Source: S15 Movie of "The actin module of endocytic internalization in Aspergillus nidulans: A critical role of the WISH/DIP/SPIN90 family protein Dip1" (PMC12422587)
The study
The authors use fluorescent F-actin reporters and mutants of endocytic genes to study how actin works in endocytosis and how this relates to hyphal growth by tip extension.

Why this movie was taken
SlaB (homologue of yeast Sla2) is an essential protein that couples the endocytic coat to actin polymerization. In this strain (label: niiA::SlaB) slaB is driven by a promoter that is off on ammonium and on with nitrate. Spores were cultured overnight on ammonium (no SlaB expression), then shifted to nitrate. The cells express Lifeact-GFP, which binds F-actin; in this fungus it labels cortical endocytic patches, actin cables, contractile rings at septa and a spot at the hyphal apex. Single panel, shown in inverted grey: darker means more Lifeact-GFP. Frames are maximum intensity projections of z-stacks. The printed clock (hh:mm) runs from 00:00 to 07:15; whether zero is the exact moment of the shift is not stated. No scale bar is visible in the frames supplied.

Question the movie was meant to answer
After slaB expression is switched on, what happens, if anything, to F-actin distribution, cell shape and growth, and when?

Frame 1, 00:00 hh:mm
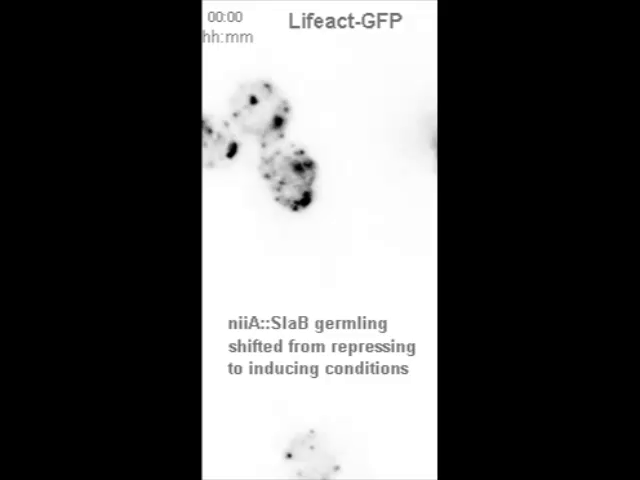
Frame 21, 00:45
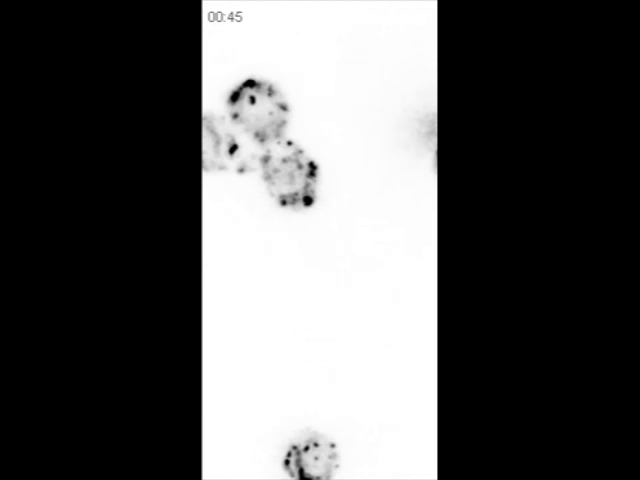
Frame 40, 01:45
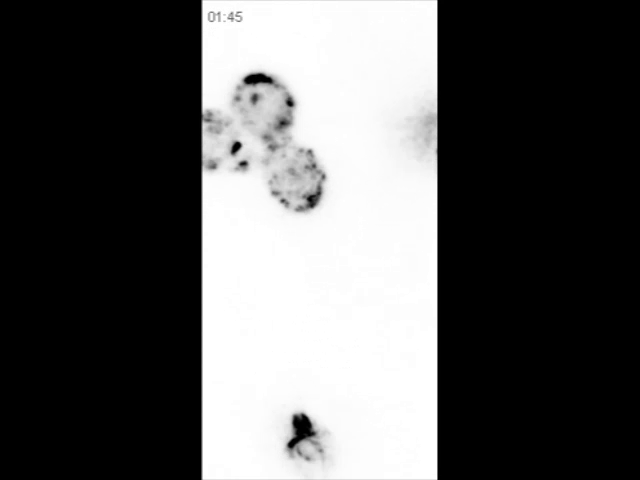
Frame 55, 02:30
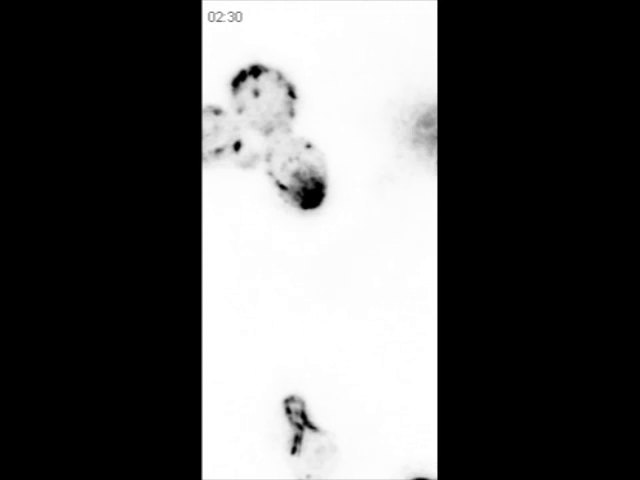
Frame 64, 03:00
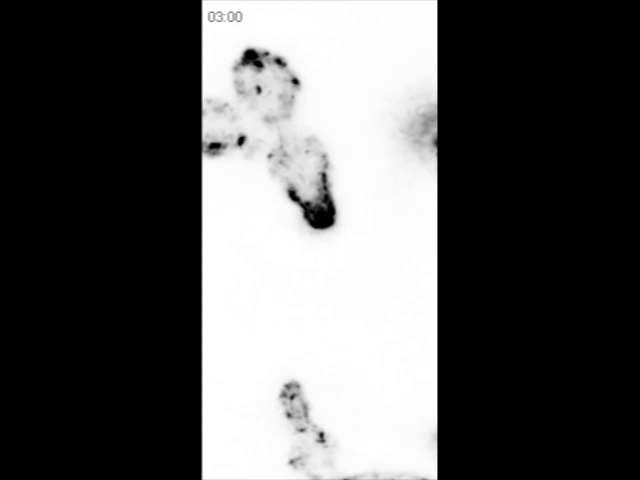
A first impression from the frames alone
The future tube site is already marked by F-actin in the arrested cell. Seen: although other sites come and go, the distal end of the lower lobe carries a clump, cluster or crescent in every sample from 00:00 to 02:00, and the tube emerges there between 02:45 and 03:15. The notes stress competing, wandering sites, but this pole is never empty. Known: A. nidulans without SlaB can establish but not maintain polarity. Inference: the arrested cell may keep a polarity landmark, so recovery reactivates an old tip rather than choosing a new one. This would separate polarity memory, perhaps independent of SlaB, from polarized extension, which may need SlaB.

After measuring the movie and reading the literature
Arrested fungal cell shows actin where tube emerges
In one swollen, growth-arrested fungal germling the pole that later sprouts a tube is richer in actin from the first image, but only 1 of 3 outgrowth sites measured is marked that early, and another germling still lacking the missing protein has a similar mild actin bias at its old tip.

The tests that would establish a polarity memory cannot be run here: there are no images before the shift, no landmark protein, no bright-field history and one recovering movie. The one usable internal comparison went against marking from time zero. 

What is seen is narrower. Up to 02:00 the movie holds nine images. In 9 of 9, the distal pole of the lower lobe, where the tube later emerges, has 1.3 to 1.9 times the mean cortical Lifeact of that lobe, and the result survives other ring depths. The pole is never empty. It is not singled out either: for 45 minutes a cluster on the right flank is as strong or stronger and makes no tube, and 8-12% of fixed angles do as well. The pattern reshuffles between 00:45 and 01:00; only afterwards does it resemble the final one (0.72-0.87, against 0.23-0.55 before).

Only 1 of 3 outgrowth sites is marked at 00:00. The upper-lobe site is below average at 00:00-00:30 and is first marked at 00:45, long before its growth is clear at 03:15. The bottom cell shows no early mark, but is cropped and weak.

An ordinary reading fits the marked site. Germlings without SlaB make a short tube, swell and stop, and their patches are not disassembled. I therefore measured S14, where SlaB is still off, by the same kind of angular ratio. The tip sector of its swollen lobe is 1.25-1.28 times the mean and above it in 20 of 20 frames of one cell, close to the early S15 values. This is not a clean peak: it ranks 2-10 of 27 angles, and the maximum lies to one side. It shows that a mild tip bias exists without recovery; it does not separate stalled patches from cell geometry. That the lower lobe of S15 is the old apex is my inference from shape.

The paper already reports that patches polarise towards the apex about two hours after the shift, and Fig 6H shows this cell from time zero. What it does not give, in the passages read, is the earlier enrichment as a measurement or the difference between the lobes. A study with the conditional slaB allele suggested that SlaB loss may itself disturb landmarks. The original slaB paper could not be opened.

I rate residue at the old apex about 60%, chance or geometry 20%, a SlaB-independent landmark 13%, and early recovery alone 7%. Scoring tube angle against early actin angle in many germlings, with TeaR imaged through arrest, would decide.

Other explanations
1. SlaB-independent polarity landmark (first reader), about 13%. For: the same pole is enriched before and after the reshuffle and makes the tube. Against: upper lobe not marked at 00:00-00:30; equal rival cluster early; S14 shows a similar bias without regrowth in the 2 min filmed; PMC5880334 suggests SlaB loss may disturb landmarks. Landmark proteins untested.
2. Chance or geometry (elongated lobe, projection, curved pole), about 20%. For: 8-12% of fixed angles do as well, n = 1 lobe; S14's similar ratio may also come from shape. Against: 9 of 9 at three depths.
3. Early recovery as sole cause, about 7%. Fig 6H labels 0 as the shift, so later samples may contain new SlaB. For: resemblance to the final profile rises at 01:00; upper lobe first marked at 00:45. Against: lower pole enriched at 00:00.
Artefacts: drift and repeated frames checked; clipping limits amounts.

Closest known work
Nearest opened: PMC12422587 (source): same cell; reports repolarisation to the apex at about 2 h. Left as new: only the measurement that one pole is 1.3-1.9 times the ring mean in 9 of 9 images up to 2 h, and that the upper-lobe site is not marked until 00:45. 
PMC5880334 (opened in passages): same conditional slaB approach, reverse shift; SlaB depletion collapses the main axis and activates secondary ones; authors suggest effects on landmarks. No recovery; ChsB, not actin. 
PMC8304394 (opened in passages): Arp1 accumulates at germination and branch sites before growth in other fungi and cites similar early appearance of an A. nidulans cell end marker. Normal germination; different protein. 
PMC3094757, PMC11602027 (not opened; abstracts): Tea1 landmarks and Rho1-Rgf1 pole choice in fission yeast. 
PMC2950435 (original slaB study) and PMC4673053: tried, not in the open collection, so prior report cannot be excluded.

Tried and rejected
Radial edge detection ran across the neck and a loose mask included halo with neck-dominated peaks; both replaced. First S14 axial profile is withdrawn: its mask missed the conidium (empty bins) and its last, partial bin read 12.3, against the trend; the proper mask replaces it. In a check the trend is not strictly monotonic (22.8 at the conidium, 14.9 next), and the tip bin is the maximum in 14 of 20 frames at 15 px and 17 of 20 at 25 px. S3 set aside. S16 viewed only. Literature searches found no paper testing whether an endocytosis-arrested tip regrows at its old site; open abstracts only.

